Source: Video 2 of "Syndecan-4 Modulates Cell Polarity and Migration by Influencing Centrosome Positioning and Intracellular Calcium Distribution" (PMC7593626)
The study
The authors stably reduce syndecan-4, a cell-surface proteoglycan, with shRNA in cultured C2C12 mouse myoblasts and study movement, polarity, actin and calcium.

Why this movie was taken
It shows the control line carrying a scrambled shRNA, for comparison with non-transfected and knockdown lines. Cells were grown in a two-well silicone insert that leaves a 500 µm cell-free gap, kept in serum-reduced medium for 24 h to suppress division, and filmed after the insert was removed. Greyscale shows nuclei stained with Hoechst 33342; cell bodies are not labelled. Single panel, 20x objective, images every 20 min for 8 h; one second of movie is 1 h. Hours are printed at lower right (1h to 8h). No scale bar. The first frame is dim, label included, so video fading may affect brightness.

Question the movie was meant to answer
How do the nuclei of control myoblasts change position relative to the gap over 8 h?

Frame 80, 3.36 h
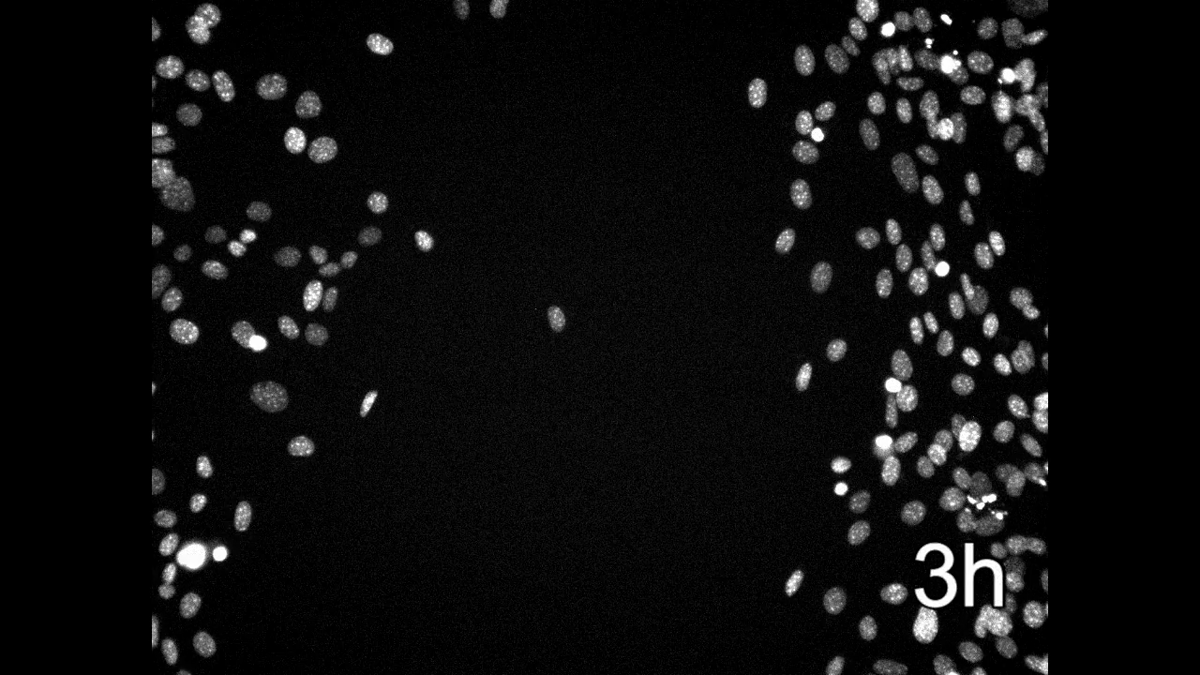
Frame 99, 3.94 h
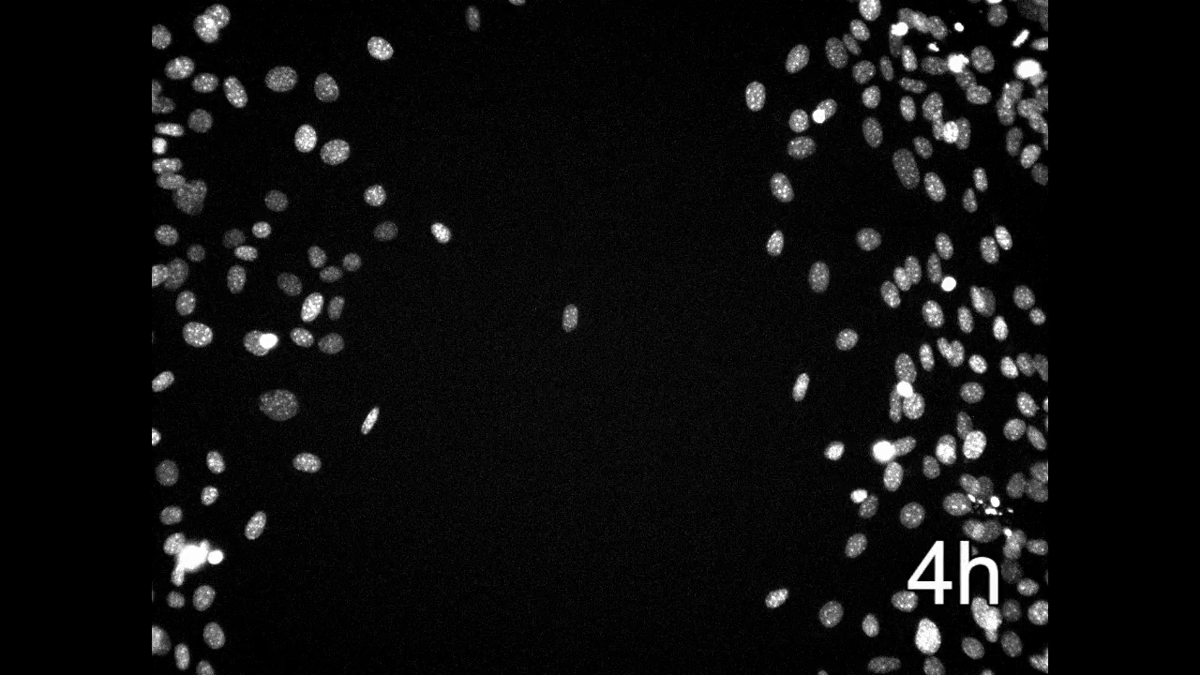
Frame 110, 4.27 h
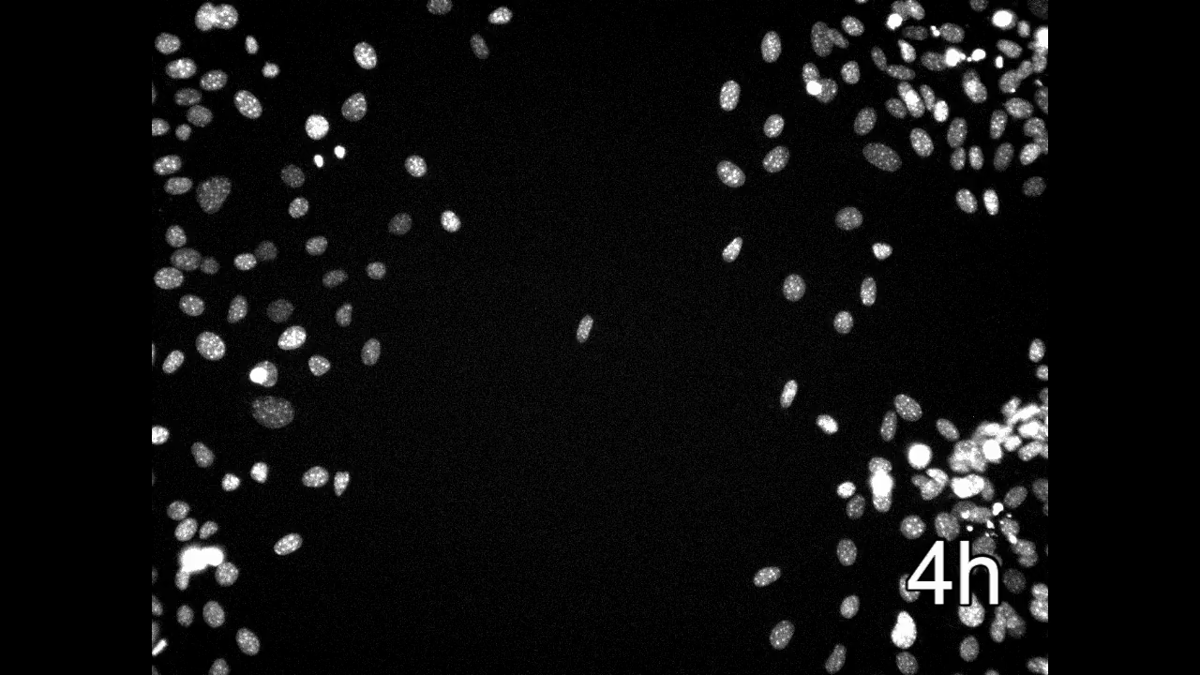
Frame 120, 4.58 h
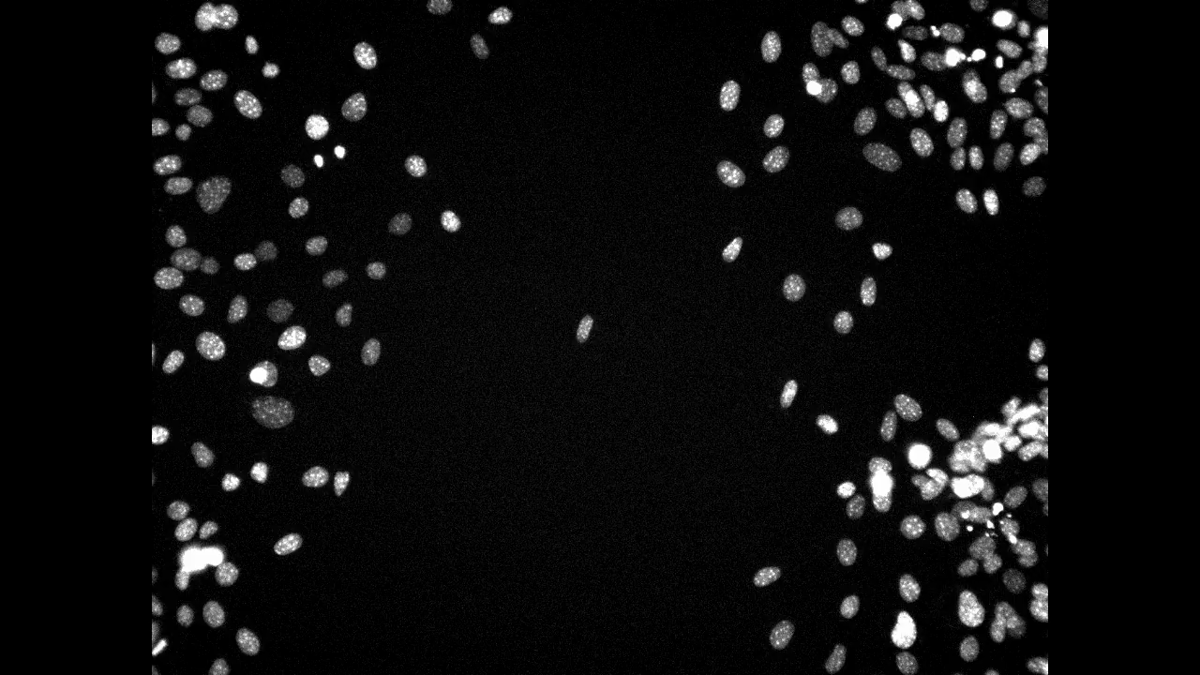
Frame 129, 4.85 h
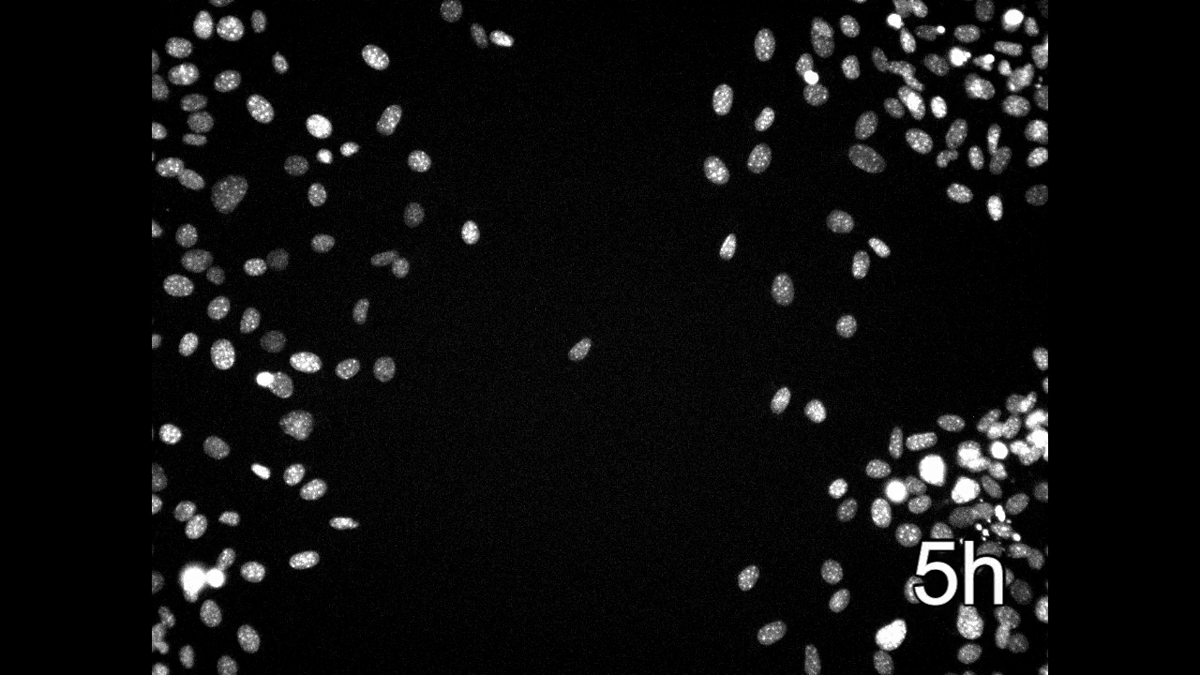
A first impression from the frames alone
A patch of the dense myoblast sheet tears abruptly, and its two rims spring apart. Seen: between the 3.94 h and 4.00 h frames, one imaging step, a populated interior area empties. Nuclei pile into an intense overlapping heap on one side, while the opposite rim jumps the other way. The next exposure shows little further displacement. Established: contractile cell sheets retract when tension exceeds adhesion. Inference: myoblasts often treated as individual migrants were carrying connected actomyosin tension, and a local adhesion failure released it. Fluid shear during handling remains possible but less readily explains opposite motion of the two rims. Syndecan-4 links matrix to integrin signalling, so tear frequency could be a phenotype that gap-area measures miss.

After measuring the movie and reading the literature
A myoblast sheet opens abruptly behind its front
In one control movie of migrating mouse muscle precursor cells, a patch behind the moving front opened once between two pictures taken 20 minutes apart, most of its nuclei ending in a heap below, while at least one and probably three nuclei on the upper rim jumped the other way; the cause was not tested.

What this movie cannot test comes first: only nuclei are stained, pictures are 20 minutes apart, and there is no force reading, inhibitor or instrument log. Tension and adhesion failure are therefore inferences. The event was seen once, in 1 of 4 movies.

The opening itself is real. Behind the front of the dense right-hand sheet, 23 detected nuclei became 9 between two consecutive exposures, then 4, and nuclear coverage fell from 41.5% to 5.1%. Signal nearly doubled in the band below while the total changed by 2%, so most material moved and did not float away. Nuclear detections fell from 87 to 80, probably through overlap in the heap, so exact survival is not shown. Drift was 1.5 px and nuclei stayed sharp.

The lower flap moved up to about 76 µm by intensity transport, less with distance. This is at least 3.8 µm/min, against a plotted mean crawling speed near 0.57 and mean maximum near 1.3. All three front nuclei tested hardly moved vertically.

The upper rim is weaker evidence. Of eight nuclei tested, five matched clearly: three went up by 22-29 µm and two went down. The downward matches collide on a nucleus also claimed by an upward one, so one upward match stands uncontested and the others are favoured by brightness and arrangement only. In the two earlier control intervals the median was 0 and -3.5 px. Contrary to the first reader, the rim kept moving: four of four clear matches went up another 9-16 px in the next interval.

I still favour local adhesion loss followed by cell retraction, at about 60%. A mechanical or fluid disturbance stays possible, since most movement was one-sided and debris motion could not be measured. Toxic or light-induced retraction is a further possibility. The site thinned beforehand, but the divergence of nuclear motion was not unusual against control windows.

There was no repeat in the other three movies, and one field per line says nothing about syndecan-4. The paper does not report the opening in the passages, figures and supplements examined. One fixed scrambled culture shows gaps behind its front, but a still cannot show how they formed. The nearest opened paper describes induced retraction of epithelial sheets over more than 100 µm. What remains new is one apparently uninduced case in gap-closing C2C12 cells, of a familiar kind. Its practical use is a caution: interior nuclei tracked through this step would record sheet displacement, not crawling.

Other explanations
Fluid, plate or mechanical disturbance peeling a weak patch, about 20%: for, mostly one-sided motion, hole at the image edge, no log, one event only; debris cannot be used against it because its motion could not be measured. Against, upward motion of some rim nuclei and 3 of 3 front nuclei unmoved. A jolt could also trigger release of tension.
Toxic or light-induced retraction (Hoechst, repeated excitation, low serum), about 12%: for, a bright compact nucleus inside the patch at exposure 10 and others nearby. Against, local, and the area repopulates. Cell survival was not tracked.
Ordinary collective crawling, about 5%: against, about 76 µm in at most 20 min is >=3.8 µm/min, against plotted scrambled mean about 0.57 and mean maximum about 1.3 µm/min; this speed is from intensity transport.
Splice, shift, focus or display artefact, about 3%: against, drift -1.5 px and nearby nuclei in register.

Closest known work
Nearest opened paper: PMC3167843 (passages). An epithelial sheet retracts over more than 100 µm, within minutes of trypsin breaking bonds, and after local blebbistatin. Same: large, fast retraction of a sheet. Differs: induced, epithelial, with a contractility test. What is left as new here: one apparently uninduced opening behind the front of a gap-closing C2C12 sheet.
PMC13469578 (passages opened): model of spontaneous holes in cell monolayers, citing MDCK experiments on soft gels. Differs: epithelial, theoretical, holes suppressed at high friction.
PMC10019763 (passages opened): C2C12 layers as contractile active nematics. Same cell line; slow bilayering (12-15 µm/h), no tear in the passages returned.
PMC13594122 (passages opened): primary myoblast nematics; cites monolayer rupture; no tear in the passages returned.
PMC11525174 (not opened, abstract only): rupture of epithelial monolayers.

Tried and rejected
Point-set registration across the step failed (a check also had a faulty detector).
Hand-picked upper-rim matching left out a nucleus matched at +31 px in my first report; replaced by all detected nuclei with control intervals and a check of colliding matches.
"About 30 nuclei" rejected: counted drop is 14 to 19. "Debris stayed put" withdrawn. "Nuclei survive" withdrawn as untracked.
Strain precursor tested and not exceptional. Intensity transport inside the emptied region is meaningless and not used. Knockdown effect untestable. Searches found no direct match.

